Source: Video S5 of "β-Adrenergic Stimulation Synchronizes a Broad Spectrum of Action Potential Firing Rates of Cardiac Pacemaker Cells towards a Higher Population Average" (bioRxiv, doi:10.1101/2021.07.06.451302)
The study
The authors enzymatically isolate single cells from the sinoatrial node, the heart's pacemaker region, of male guinea pigs. They image calcium in each cell twice, before and about 5 min after starting 1 µM isoproterenol, a β-adrenergic receptor agonist, and compare the recordings across many cells.

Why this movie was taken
It is the basal recording of one example cell, before any isoproterenol; a separate movie shows the stimulated state. Single grayscale panel. The cell is loaded with the calcium indicator Fluo-4 (brighter when cytosolic calcium rises) and filmed by 2D camera imaging through a 63x oil objective in physiological solution at 35 °C. Sampling is 100 frames per second; the video covers 3.67 s (368 frames). No clock or scale bar is visible in the frames supplied. The other bright or round objects in the field are not identified by the paper.

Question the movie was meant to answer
How does the calcium signal in this cell behave over time and across the cell in the basal state?

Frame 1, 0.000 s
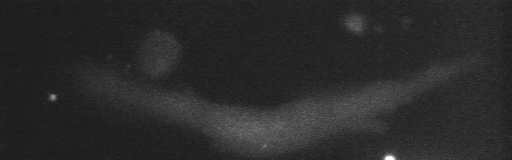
This is a single pacemaker cell from the guinea pig sinoatrial node, a long, bent, tapering cell freed from its neighbours, so any rhythm it shows must be its own. In such cells, membrane currents and calcium cycling are known to drive each other. During diastole, ryanodine receptors on the sarcoplasmic reticulum release small local puffs of calcium, and the sodium-calcium exchanger turns these into inward current that helps bring the membrane to threshold. L-type channels then open, the action potential triggers release throughout the cell, and SERCA and the exchanger clear the calcium. Not every isolated cell completes this loop: some beat regularly, some erratically, and some produce only local releases. This recording tests which applies here before β-adrenergic stimulation, which would raise cAMP and speed calcium cycling.

At this moment the cell shows no obvious wave or cell-wide transient: Fluo-4 is dim and diffuse along its length. The brighter middle is probably just thicker cytoplasm holding more dye, since uncalibrated Fluo-4 intensity reports dye amount as well as calcium. One small spot near the lower edge could be a local release or trapped dye; only its persistence will tell. The cell appears to be at low calcium, but one frame cannot separate a pause between beats from lasting silence.

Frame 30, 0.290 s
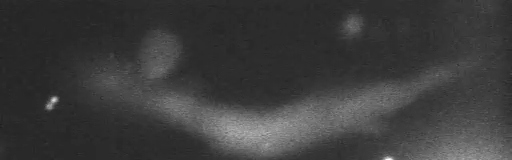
The pacemaker cell fires one cell-wide calcium transient, so it is not silent in the basal state. Fluo-4 starts to climb at 0.110 s and peaks by 0.130 s from the bend to both tapering ends, while the neighbouring round bodies hardly change. Calcium waves in cardiac cells usually travel at around 100 µm/s, too slow to fill a long cell in 20 ms, so an action potential probably opened L-type channels and triggered ryanodine receptors throughout.

At 0.100 s, one frame before the cell-wide rise, a small patch at the lower margin of the bend brightens by about a tenth relative to its surroundings. It looks like a late-diastolic local release that merges into the transient, though it could be simply the first site to respond to the action potential.

Calcium is already falling by 0.190 s, loses half its rise within about 70 ms and is close to its pre-beat level by 0.290 s, presumably through SERCA and the sodium-calcium exchanger.

My low-calcium reading at 0.000 s was unsafe, because the round bodies and background were also dimmer then, suggesting weaker illumination. The spot near the lower edge stays fixed, which favours trapped dye; its later loss coincides with field-wide blur. One beat does not establish rhythm.

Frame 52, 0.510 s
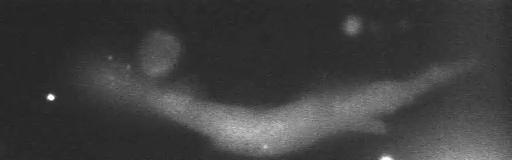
The pacemaker cell fires a second cell-wide calcium transient, so its own clock is cycling without isoproterenol. Fluo-4 rises from the bend to both tapering ends between 0.380 and 0.400 s, while the neighbouring round bodies barely change. This again fits action-potential-triggered release better than a travelling wave. The upstrokes are about 0.275 s apart, or 3.6 beats per second, but a single interval cannot show regularity.

Calcium falls more slowly than it rises, dropping steeply by 0.440 s and still sitting above its 0.360 s level at 0.510 s, probably as SERCA and the exchanger clear it. The first decay was less complete at 0.290 s than I said, because the cell kept dimming until 0.360 s.

No local release stands out before this upstroke, and the lower-margin site that brightened early at 0.100 s does not lead the cell this time. A faint patch beside the bend stays put before and after the beat, suggesting fixed structure. The lower-edge spot returns in place with sharper focus, supporting trapped dye.

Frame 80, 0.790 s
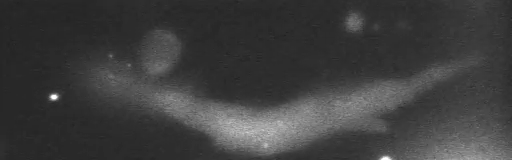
The pacemaker cell completes its second recovery and fires a third cell-wide calcium transient, so basal beating is now sustained over three cycles. Fluo-4 keeps falling until about 0.600 s and changes little by 0.650 s, suggesting that SERCA and the sodium-calcium exchanger have brought cytosolic calcium to a diastolic low. Between 0.660 and 0.680 s both tapering arms, the bend and the short side branch brighten together, while the neighbouring round body stays nearly constant, again supporting release synchronised by an action potential. Calcium is already lower by 0.740 s and still declining at 0.790 s.

At 0.660 s, one frame before the main rise, the same lower-margin site in the bend that led the first beat brightens locally again. In guinea pig pacemaker cells, local releases are known to favour particular sites beneath the membrane and often merge into the transient (PMC5612473). This could be such a site, or a place where the action-potential response is simply earliest.

This upstroke follows the last by about 0.28 s, almost exactly the first interval, so the cell may be regular at about 3.6 beats per second. The patch beside the bend stays fixed through diastole and after the beat, so it is probably structure or trapped dye.

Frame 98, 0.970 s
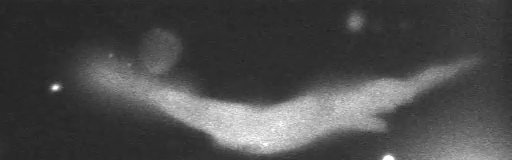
The pacemaker cell finishes its third recovery and fires a fourth cell-wide calcium transient, so its basal beating now looks close to regular. Fluo-4 falls ever more slowly through 0.940 s, consistent with SERCA and the sodium-calcium exchanger bringing calcium toward its diastolic low.

The upstroke is caught early. At 0.960 s all regions have started to brighten, but the margins have made more of their rise than the deep bend: the lower margin is past two-fifths of it and the deep bend about three-tenths. This suggests that L-type channels trigger ryanodine receptors beneath the membrane slightly before calcium reaches the interior. By 0.970 s the bend, both tapering arms and the side branch are all bright, while the round neighbours stay steady. A wave at about 100 µm/s would cover only some 1 µm in 10 ms, so an action potential triggering release throughout remains the best explanation.

This upstroke follows the last by about 0.30 s. Averaged over three cycles, the period is 0.283 s, about 3.5 beats per second, with no clear progressive slowing.

The faint spot beside the bend reappears in the same place, again favouring fixed structure. No local release precedes this upstroke, so what paces the membrane here remains unseen.

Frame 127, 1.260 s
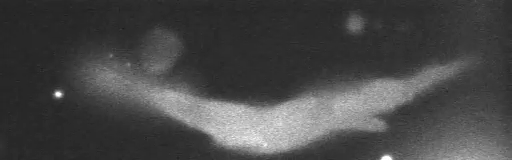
The pacemaker cell recovers from its fourth transient and fires a fifth between 1.250 and 1.260 s, still without isoproterenol. At 1.250 s the lower margin and side branch have brightened just above their resting level while the deep bend has barely moved, so release again appears to begin beneath the membrane. By 1.260 s the bend, both arms and the side branch are bright together while the round neighbour stays steady, as expected if an action potential triggers release throughout. This upstroke follows the last by about 0.29 s, and four cycles average 0.286 s, strengthening the case for a regular rhythm. The slightly dimmer cell than at 0.970 s need not mean a weaker beat, since calcium has not yet peaked.

Calcium falls steeply between 1.020 and 1.120 s, then levels off by 1.160–1.210 s, presumably through SERCA and the sodium-calcium exchanger. The decline is not uniform: at 1.020 s a region beside the bend outlasts its surroundings, yet it does not stand out at 1.260 s. This may be the nucleus, where calcium is known to lag the cytosol in cardiac myocytes (PMC6373492), or thick cytoplasm that is cleared late, so my fixed-structure reading may be incomplete. No local release clearly precedes the beat.

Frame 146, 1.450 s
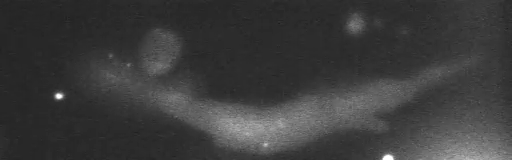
The pacemaker cell clears its fifth calcium transient and rests in diastole, with no sixth beat yet by 1.450 s. Fluo-4 stays high through 1.290 s, falls most steeply between 1.290 and 1.360 s, then declines slowly to little change at 1.420–1.450 s. SERCA and the sodium-calcium exchanger would produce such a slowing decay, as removal slackens when calcium nears its resting level. The round neighbour does not dim in step, so the fall belongs to the cell. At the 0.27–0.29 s period, the next upstroke is due at about 1.48–1.55 s, so the pause fits the rhythm.

The region beside the bend blends in at 1.260 s, is among the brightest at 1.290 s and stands out through 1.360 s, suggesting a lag in both rise and fall. That supports a nucleus or other slowly exchanging compartment, although shifting focus could contribute. Its faint remnant at 1.450 s lies where a fixed patch was seen before, so it is not evidence of a new diastolic release.

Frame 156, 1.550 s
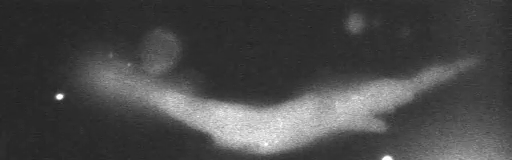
The pacemaker cell fires its sixth calcium transient within the window its rhythm predicted. This interval is about 0.27 s and five cycles average 0.283 s, or roughly 3.5 beats per second without isoproterenol.

Fluo-4 drifts slightly lower until about 1.500 s, so removal was not quite finished at 1.450 s, and it shows no clear rise or local release by 1.520 s. By 1.530 s the bend, both arms and the side branch have all brightened. A wave at about 100 µm/s would cover only some 1 µm in those 10 ms, strong timing evidence for action-potential-triggered release.

The cell as a whole peaks at 1.540 s and has begun to dim by 1.550 s. At 1.530 s the margins are further through their rise than the deep middle of the bend, which then catches up. Sinoatrial cells are known to have few T-tubules, so release probably starts beneath the membrane and then spreads inward. The cell outline and branch hardly move during the beat, so contraction is an unlikely cause of the edge change.

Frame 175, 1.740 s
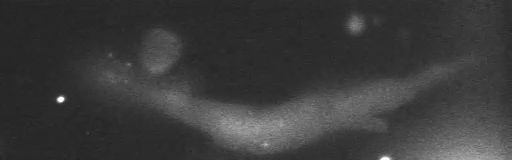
The pacemaker cell clears its sixth calcium transient and reaches diastole again, with no seventh beat yet at 1.740 s. Fluo-4 is already lower at 1.580 s, falls through 1.680 s and changes little by 1.710-1.740 s, while the round neighbour does not dim. This again fits a slowing removal by SERCA and the sodium-calcium exchanger. At the established period, the next upstroke is due at about 1.79-1.82 s.

Clearance is uneven at first: the out-of-focus end near the round neighbour has dimmed clearly by 1.580 s, when a band at the bend remains brightest. That band merges with its surroundings by 1.640 s. A slowly exchanging compartment such as the nucleus could outlast the cytosol this way, and thin ends may clear faster because they have more membrane per volume, though focus could contribute.

A small speck near the bend keeps its place from the transient into diastole, so it is probably structure or dye rather than a local release. No late-diastolic rise is visible.

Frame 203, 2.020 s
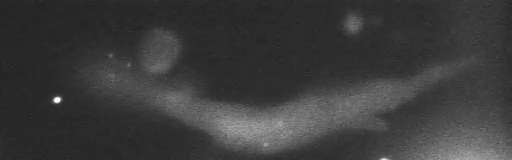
The pacemaker cell fires its seventh calcium transient between 1.820 and 1.830 s, slightly later than I predicted, then clears it. This cycle lasts about 0.30 s against 0.27 s for the one before, while six cycles average 0.286 s, so the basal rhythm holds near 3.5 beats per second with some variation from beat to beat. Fluo-4 is slightly lower at 1.790 s than at 1.740 s, with no late-diastolic rise or local release, before the bend, both arms and the side branch brighten together.

At 1.830 s the margins are nearly as bright as the middle, but by 1.880 s they and the thin ends have dimmed while the middle stays high. This repeats the sixth beat's pattern and strengthens the idea that release starts beneath the membrane and spreads inward. Margins may also clear first, since the sodium-calcium exchanger sits in the surface membrane, though thickness and out-of-focus light also affect how the middle looks.

Calcium falls steeply by 1.930 s and more slowly to 2.020 s, probably as SERCA and the exchanger near resting calcium. The next upstroke is due around 2.10–2.13 s.

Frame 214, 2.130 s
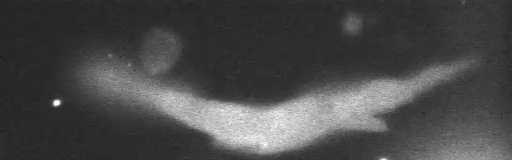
The pacemaker cell fires its eighth calcium transient between 2.110 and 2.130 s, inside the predicted window. This cycle lasts about 0.29 s, within the 0.27–0.30 s spread already seen. The rhythm is therefore regular but not perfectly metronomic, and small beat-to-beat variation is common in isolated sinoatrial cells.

Before the beat, Fluo-4 falls slightly until about 2.060–2.080 s and then changes little through 2.110 s, as expected when SERCA and the exchanger approach balance with resting calcium leak. No late-diastolic rise or local release stands out; the small spots at the bend hold their places throughout.

The bend, arms and side branch then brighten together within 20 ms, again too fast for a wave, while the round neighbour does not brighten. At 2.120 s every region is about halfway up, with the lower margin furthest ahead and the deep bend trailing slightly. That fits release starting beneath the membrane, and since the branch and outline barely move, contraction is an unlikely explanation.

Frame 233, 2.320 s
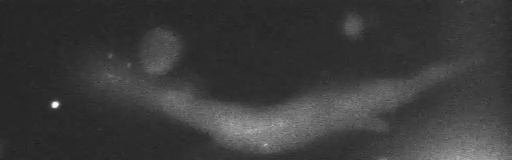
The pacemaker cell clears its eighth calcium transient and approaches diastole, with no ninth beat by 2.320 s. Fluo-4 falls most steeply between about 2.160 and 2.190 s, then ever more slowly to 2.320 s, while the round neighbour does not dim. Removal by SERCA and the sodium-calcium exchanger would slow in this way as cytosolic calcium nears rest.

Clearance again begins unevenly. By 2.160 s the margins and the out-of-focus end have dimmed, while a patch at the bend is at its brightest, fitting release that reaches the deep cytoplasm late and removal that acts first near the membrane. The patch has largely merged with its surroundings by 2.190 s. A nucleus would be expected to lag longer, so this beat gives that reading little support, and thick cytoplasm or focus could explain the patch.

Faint grains at the bend at 2.320 s barely exceed the noise, so they are not convincing local releases. At 0.28-0.30 s per cycle, the next upstroke is due around 2.39-2.43 s.

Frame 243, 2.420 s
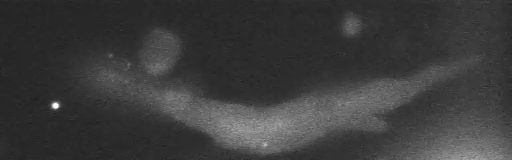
The pacemaker cell begins its ninth calcium transient between 2.410 and 2.420 s, inside the predicted window. Until then Fluo-4 drifts slightly lower and levels off by 2.390–2.400 s. No late-diastolic rise or local release exceeds the noise, and the small specks at the bend stay fixed.

This beat is caught early. By 2.420 s the lower margin has made almost a quarter of its rise and the upper margin about a sixth, with both arms and the side branch also brightening, while the deep middle of the bend has made only about a tenth, flattening the usual contrast. The lower-edge speck stays sharp and the outline barely moves, making a focus shift or contraction less likely, so this strengthens the case for L-type channels triggering release beneath the membrane before calcium reaches the interior.

The last cycle is about 0.305 s and the last three average 0.299 s, against 0.283 s for the first five. Since single cycles already range from 0.27 to 0.30 s, this may be ordinary variability rather than a true slowing.

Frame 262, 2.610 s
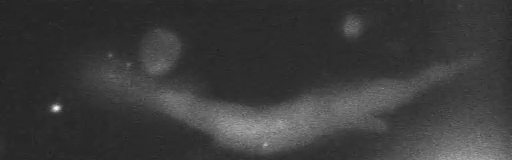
The pacemaker cell completes its ninth calcium transient and is returning toward diastole, with no tenth beat by 2.610 s. Fluo-4 brightens along the whole cell by 2.450 s, including both arms and the side branch, while the round neighbour stays steady. The deep middle of the bend, which lagged at 2.420 s, has now caught up, as expected if calcium released beneath the membrane spreads or triggers further release inward.

Calcium falls fastest between 2.450 and 2.520 s, then more slowly to 2.610 s, probably as SERCA and the sodium-calcium exchanger near resting calcium. The thin arms and out-of-focus end dim sooner than the bend, again fitting faster clearance where membrane area per volume is high.

The branch tip and lower-edge speck barely move, so strong contraction is an unlikely cause of the edge changes. Grains beside the bend persist in place and are not convincing local releases. At 0.28–0.30 s per cycle, the next upstroke is due around 2.68–2.72 s.

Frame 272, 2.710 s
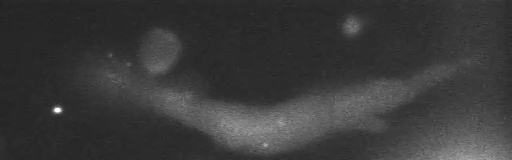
The pacemaker cell finishes clearing its ninth transient and is just starting its tenth upstroke at 2.710 s. Fluo-4 drifts down slowly and nearly levels off by about 2.680–2.700 s, while the round neighbour stays steady, as expected when SERCA and the sodium-calcium exchanger near balance with resting leak. The deep bend loses most of what remains, while the thin arms change little, fitting their earlier clearance.

At 2.710 s the steady late-diastolic fall reverses: the cell as a whole gains a few per cent of a normal transient, with the margins of the bend rising most and the round neighbour unchanged. The gain is small but well outside the variation between preceding diastolic frames, so it is probably the first release beneath the membrane. The cycle has lasted about 0.29 s, matching the recent rhythm.

The grain beside the bend stands out more at 2.710 s, but it has kept its place throughout. Repeated release from one site could do this, yet dimmer surroundings around trapped dye or fixed structure explain it better.

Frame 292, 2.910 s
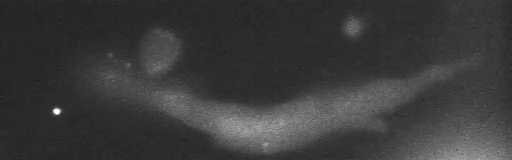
The pacemaker cell completes the upstroke of its tenth calcium transient, which began faintly at 2.710 s, then clears most of it by 2.910 s. By 2.720 s Fluo-4 is bright through the bend, both arms and the side branch while the round neighbours stay steady, and it peaks at 2.730 s, again fitting action-potential-triggered release.

This cycle lasts about 0.29 s and the last four average 0.297 s. That is within the range of single cycles seen so far, so the basal rhythm continues near 3.4 beats per second.

At 2.740 s the margins nearly match the middle. Calcium then falls sharply by 2.780 s and more slowly to 2.910 s, with the thin arms and upper margin dimming ahead of the deep bend. This fits SERCA acting throughout while the sodium-calcium exchanger helps most near the membrane, though thickness also affects brightness.

The grain beside the bend stays in place, so no new local release is evident. The next upstroke is due around 3.00–3.05 s.

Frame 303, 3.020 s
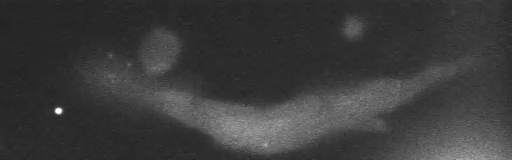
The pacemaker cell finishes clearing its tenth transient and starts its eleventh between 3.010 and 3.020 s, inside the predicted window. Fluo-4 drifts down ever more slowly through 2.980–3.010 s, as expected when SERCA and the sodium-calcium exchanger near balance with resting leak. No late-diastolic rise or convincing local release stands out before the upstroke. The grain beside the bend keeps its place, then blends in as its surroundings brighten, as fixed structure would.

This upstroke is again caught early. By 3.020 s both margins of the bend, the side branch and the out-of-focus end have brightened, the lower margin furthest, while the deep middle has gained slightly less. The lower-edge speck stays sharp and in place, so this probably reflects release triggered beneath the membrane just before calcium reaches the interior, not a focus shift.

This is the longest cycle so far, about 0.31 s, and the last five average just under 0.30 s. The cell holds a steady rhythm near 3.4 beats per second, with variation of a few hundredths of a second from beat to beat.

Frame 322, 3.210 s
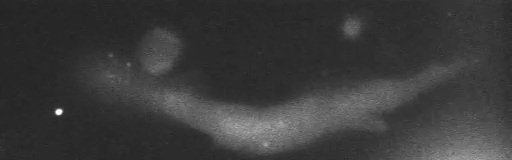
The pacemaker cell completes its eleventh calcium transient and is returning to diastole, with no twelfth beat by 3.210 s. The deep middle of the bend, which lagged at 3.020 s, has caught up by 3.050 s, when both arms and the side branch are also bright and the round neighbours are steady. This again fits release that starts beneath the membrane and recruits the interior within about 30 ms.

Calcium is already falling by 3.080 s, has lost most of its rise by 3.120 s, then declines ever more slowly, as SERCA and the sodium-calcium exchanger would produce near resting calcium. The margins and thin arms dim first, while a patch beside the bend stays brightest at 3.080 s.

That patch overlies the persistent grain, which remains faintly visible to 3.210 s. Thicker or slowly clearing cytoplasm around fixed structure could explain both, so neither is a convincing diastolic release. The next upstroke is due around 3.29–3.32 s.

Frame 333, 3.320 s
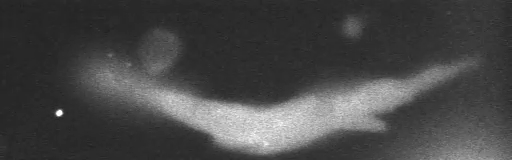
The pacemaker cell finishes clearing its eleventh calcium transient and fires a twelfth, inside the predicted window. Fluo-4 drifts slightly lower until about 3.260–3.290 s, as SERCA and the sodium-calcium exchanger approach balance with resting leak. At 3.300 s the whole cell has begun to rise, with both margins of the bend at about a tenth of their final increase and the deep bend trailing. This is clearly above the diastolic flicker and fits release that begins beneath the membrane. By 3.320 s the bend, both arms and the side branch are bright, with margins nearly matching the middle, while the round neighbours do not brighten, again fitting action-potential-triggered release.

A slightly dimmer area in the branch-side arm is visible at 3.320 s. It has appeared in the same place at earlier peaks and keeps the same brightness relative to its flanks at rest and during the beat, so it is probably a thinner or less dye-loaded region, not a compartment filling late. The grain beside the bend keeps its place, so no local release is convincing.

This cycle lasts only about 0.28 s, after 0.31 s for the one before, so the rhythm varies in both directions around 3.4 beats per second.

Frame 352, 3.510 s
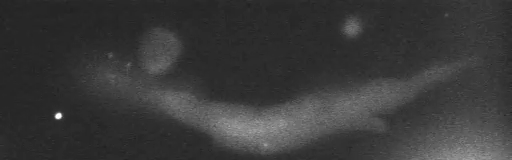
The pacemaker cell clears its twelfth calcium transient and is back near diastolic calcium, with no thirteenth beat by 3.510 s. Fluo-4 has already lost about a quarter of its rise by 3.350 s and about half by 3.380 s, then declines ever more slowly to 3.510 s, while the round neighbours do not dim in step. SERCA and the sodium-calcium exchanger would produce this as cytosolic calcium nears rest.

Clearance again starts at the edges. The out-of-focus end and thin arm tip dim early, and by 3.380 s the upper margin of the bend has faded more than its middle, as expected where surface membrane is close and the cell is thin.

The dimmer area in the branch-side arm is still visible at 3.350 s and becomes hard to see as the whole cell dims. Its brightness relative to its flanks does not change, so it neither fills late nor outlasts the cytosol, which argues against a nucleus there.

No late-diastolic release is visible. At about 0.28–0.31 s per cycle, the next upstroke is due around 3.58–3.62 s.

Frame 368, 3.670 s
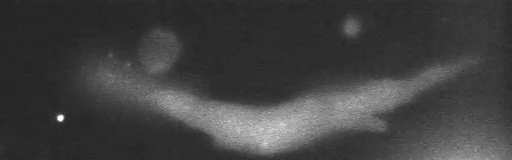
The pacemaker cell fires its thirteenth calcium transient, starting at 3.600 s as predicted, and the recording ends partway through its clearance. Fluo-4 sinks slightly until 3.590 s with no late-diastolic rise. At 3.600 s the lower margin of the bend leads the deep middle, and by 3.620 s the bend, both arms and the side branch are bright together while the round neighbours stay steady, again fitting action-potential-triggered release.

By 3.640 s the out-of-focus end and upper margin have dimmed while a patch low in the bend stays brightest. By 3.670 s calcium has fallen throughout but remains well above rest, as SERCA and the sodium-calcium exchanger would produce.

Over twelve cycles the period averages 0.291 s, about 3.4 beats per second, with single cycles from 0.272 to 0.309 s. That is a variation of about 4%, below the 7% reported on average for rhythmic guinea pig pacemaker cells (PMC5612473). In the basal state this cell therefore beats regularly and synchronously, without travelling waves. Local brightening preceded the upstroke only at one lower-margin site, before the first and third beats, so how calcium cycling and membrane currents share the pacing remains open.

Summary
This isolated sinoatrial cell repeatedly releases and clears calcium without input from neighbours. It fires thirteen cell-wide transients, with upstrokes starting from 0.110 s to 3.600 s. In each, the bend, tapering arms and, when in focus, the side branch brighten nearly together. Known pacemaker physiology explains this best: an action potential opens L-type channels, and the entering calcium triggers ryanodine receptors throughout the cell. Frames that catch the start of a beat (0.960, 2.420, 3.020 and 3.300 s) show the margins ahead of the deep bend, suggesting that release starts beneath the membrane.

Fluo-4 then falls steeply, losing half its rise in about 60–70 ms, and more slowly afterwards, presumably as SERCA and the sodium-calcium exchanger restore diastolic calcium. Edges and thin arms usually dim before the bend. The period averages 0.291 s, with single cycles from 0.272 to 0.309 s. At 3.670 s the thirteenth transient is still clearing. The membrane currents and calcium fluxes that set this rhythm were inferred, not recorded.

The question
The movie answers clearly for cell-wide behaviour: basal calcium rises rhythmically and almost synchronously, about 3.4 times per second, without a visible travelling wave. Late diastole at 1.240 s and the transients at 1.260 and 2.130 s show the contrast; the rise from 1.520 to 1.530 s best shows synchrony. Thirteen beats establish regularity only over 3.67 s.

It answers only partly for local behaviour. One site at the lower margin of the bend brightens locally a frame before the cell-wide rise, at 0.100 and 0.660 s. It could be a late local release or simply the earliest response to the action potential. No other convincing diastolic release appears. Local releases are obvious in the companion isoproterenol recording, so their scarcity here is not just poor visibility, but events weaker than about 20% of local brightness could be missed. The supplied kymograph follows a drifting particle outside the cell, so it does not test rhythm. One cell cannot represent the population, and this movie cannot show the isoproterenol response.

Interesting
First, the lower margin leads the deep bend by an estimated two to three milliseconds in nearly every beat, and margins often dim sooner. Few T-tubules could make release spread inward, with exchange strongest near the membrane. I am fairly confident of the order, since the cell hardly moves, but the lead is shorter than the frame interval and out-of-focus light blurs the interior. Fast confocal line scans with membrane labelling, with and without ryanodine, would test it.

Second, the cycle varies by about 4% from beat to beat. The last seven cycles average 0.297 s against 0.283 s for the first five, but long and short cycles occur in both groups, so a lasting slowing is not established. Chance opening of ryanodine receptors or altered membrane currents could produce such variation. Minutes-long recordings with voltage and varied light dose would separate variability from drift.

Third, an elongated body deep in the bend is brightest at rest, rises proportionally less than its surroundings and clears more slowly, as a nucleus might; a patch beside it peaks 10–20 ms later than the rest of the cell. Thick cytoplasm could contribute to both, so confidence is moderate to low. A steadily dimmer area in the branch-side arm shows no lag and is probably fixed structure. A nuclear stain with confocal, ratiometric calcium imaging would locate the nucleus and test for lag.

